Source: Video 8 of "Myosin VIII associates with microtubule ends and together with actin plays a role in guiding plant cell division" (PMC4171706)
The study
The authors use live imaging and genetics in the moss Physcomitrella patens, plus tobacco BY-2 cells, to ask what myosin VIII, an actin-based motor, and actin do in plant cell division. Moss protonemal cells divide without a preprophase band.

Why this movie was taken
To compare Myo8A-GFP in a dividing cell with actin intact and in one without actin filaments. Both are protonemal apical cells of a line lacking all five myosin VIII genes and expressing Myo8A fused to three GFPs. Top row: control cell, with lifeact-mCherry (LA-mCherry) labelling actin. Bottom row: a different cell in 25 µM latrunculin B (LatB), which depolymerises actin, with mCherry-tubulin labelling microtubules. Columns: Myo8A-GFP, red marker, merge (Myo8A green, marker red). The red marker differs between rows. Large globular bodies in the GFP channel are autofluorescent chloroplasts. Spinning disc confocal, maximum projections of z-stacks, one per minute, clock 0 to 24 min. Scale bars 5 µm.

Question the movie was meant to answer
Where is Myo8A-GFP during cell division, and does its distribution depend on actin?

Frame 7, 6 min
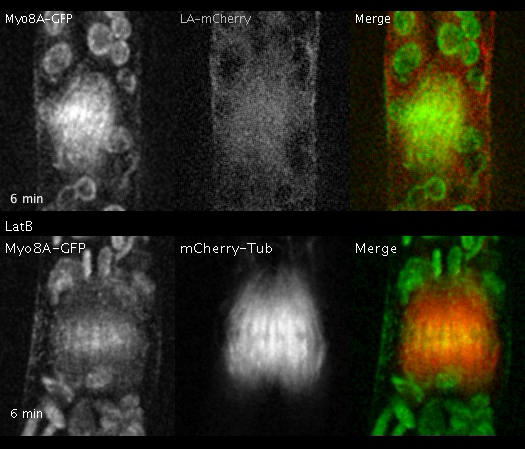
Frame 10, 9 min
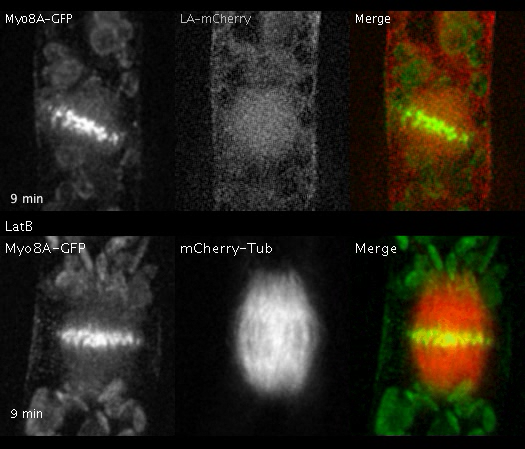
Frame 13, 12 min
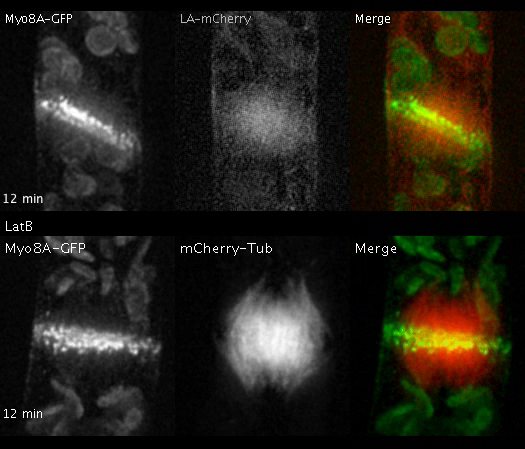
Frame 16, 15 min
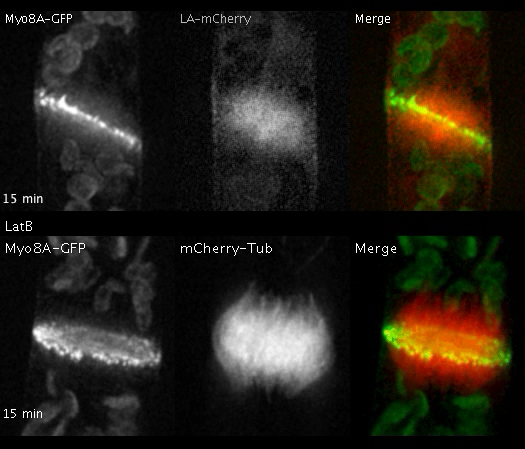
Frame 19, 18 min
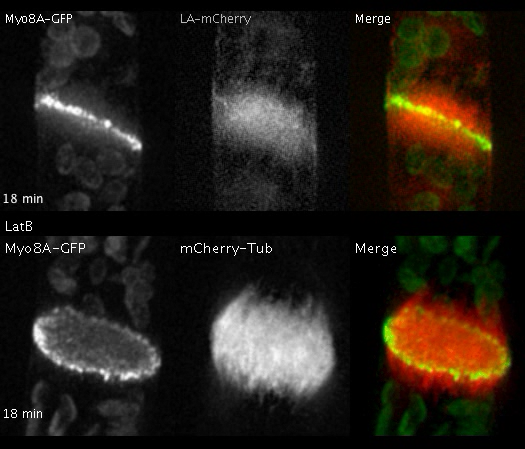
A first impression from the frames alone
Myo8A reaches the side walls before the dense phragmoplast microtubules. Myo8A puncta extend past the dense tubulin from 10 min, reach a wall by 11 min and nearly span the cell by 12 min, while the array catches up only later. Motor at the wall ahead of the phragmoplast could act as a cortical target in a cell that lacks a preprophase band. Its appearance under LatB suggests that actin filaments are not required, though their loss is unverified here.

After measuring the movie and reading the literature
Motor reaches cell wall before dense microtubules
In one dividing moss cell treated with an actin-removing drug, spots of a myosin motor reach the side walls about five minutes before the dense microtubule array does, but the movie cannot show whether thin microtubules get there first, and the paper already reports the motor at the wall ahead of the array.

What the movie cannot settle comes first. Whether Myo8A reaches the wall without microtubules needs microtubule loss, or tubulin resolved to single filaments; neither is available. Methods state that every image had background subtraction, enhanced contrast, smoothing and an unsharp mask, so dark pixels beside a very bright array do not prove absence.

The observation itself holds, in 1 of 1 LatB cell, on both sides. At 9-10 min the motor lies within or at the rim of the array, passing the half-maximum tubulin edge but not the 10% edge. At 11 min it reaches the left wall and by 12 min it spans the cell, about 2 µm (left) and 1 µm (right at 11 min) ahead of the 10% tubulin edge, which reaches the walls near 16 min. Registration is within 1 px, and equatorial wall signal rises to 3-4 times the flanking wall by 12 min.

Does it ride on thin microtubules? Faint tubulin enters the gap from 11 min and faint arcs are visible, but my overlap test came out against using this as proof: 3 of 7 puncta at 11 min and 5 of 7 at 12 min lie on tubulin, with chance at 0.61 and 0.69, and tubulin beside the array is no higher at the equator than elsewhere. The paper's Figure 8 shows Myo8A on peripheral microtubules that persist at the cortex under LatB, so I still favour that route, at only about 0.5. A separate cortical pool stays open at about 0.35: in Video 7, with actin intact, wall puncta stand apart from the spindle from 6-7 min.

Wall Myo8A outside the dense array appears in all three other movies opened, but only Video 12 has another LatB cell, filmed late and beside splayed microtubules. A drug effect on timing cannot be claimed: LatB 11 min, controls 6-7 and 9-11 min, one cell each.

The source paper contains the finding. Figure 6B is this cell and shows the motor wider than tubulin at 12 min; Figures 3 and 5C show cortical Myo8A ahead of the phragmoplast; Figure 10 draws it as the site the phragmoplast is guided to. Separate cells at 25 µM LatB show no filaments (25 cells). Only the size and duration of the lead are new. The target role is the paper's model and untested here; the paper also argues that function needs actin, so arrival under LatB speaks to localisation only. Nearest outside result: maize TAN1, which instead trails the phragmoplast.

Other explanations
1. Separate cortical pool, independent of microtubules (about 0.35). For: Video 7 wall puncta before the midzone sharpens (1 cell); Fig 5C and Fig 10; LatB overlap at chance. Against: before 10 min this LatB cell has no wall puncta and no clear rise in the ratio on the left (1.3-1.7); first-minute puncta lie near the rim. 
2. Processing hides thin microtubules, so the gap only looks empty. This concerns how the gap is read and is compatible with the best explanation. Methods: rolling-ball background subtraction, enhanced contrast, smoothing and unsharp mask on all images. For: flank tubulin is 4-19 of 255 beside an array near 250. It cannot create GFP at the wall or remove the lead over the dense array. 
3. Channel offset or timing (about 0.03). Channels were taken sequentially, but the shift is at most 1 px, the lead is on both sides and lasts several frames. 
4. LatB delays the early cortical pool (about 0.1). LatB wall at 11 min against Video 7 at 6-7 min, but the other control is also late at 9-11 min: 1 LatB cell against 2 controls that disagree.

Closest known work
PMC4171706 (source, opened) is nearest: the same cell (Fig 6B), wall Myo8A before the array in Fig 5C and Fig 10, and Myo8A at the cortex on peripheral microtubules under LatB in Fig 8. Left as new: only the measured lead in one LatB cell (about 2 µm left and 1 µm right at 11 min, closing by about 16 min).
PMC11234383 (opened, passages): maize TAN1 recruited from the phragmoplast to new cortical sites without relying on the preprophase band, trailing it in 22 of 22 cells and reduced by LatB; similar delivery idea, but a different protein and order.
PMC9072379 (opened, passages): Physcomitrella spindle position set by TPX2 and actin; no myosin VIII localisation in the passages returned.
PMC8750215 (abstract only): ATM1 tail at the membrane and cortical microtubules; no cytokinesis in the abstract.

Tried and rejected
Co-localisation of wall puncta with faint microtubules as evidence for transport: dropped, because it is at column-matched chance in the LatB cell and non-discriminating in Video 7. My first count had no chance control and looked stronger than it was. Misregistration: at most 1 px. Saturation: 17 or fewer pixels at 254 or above in the tubulin frames checked. Display rescaling: background drops around 8-9 min in all rows, so within-frame ratios and flank thresholds were used. A LatB delay of the cortical pool: rejected as a claim (1 LatB cell, 2 disagreeing controls). Wall ratios and GFP extents after about frame 18 are unusable, because the tilted ring enters the flanking rows.

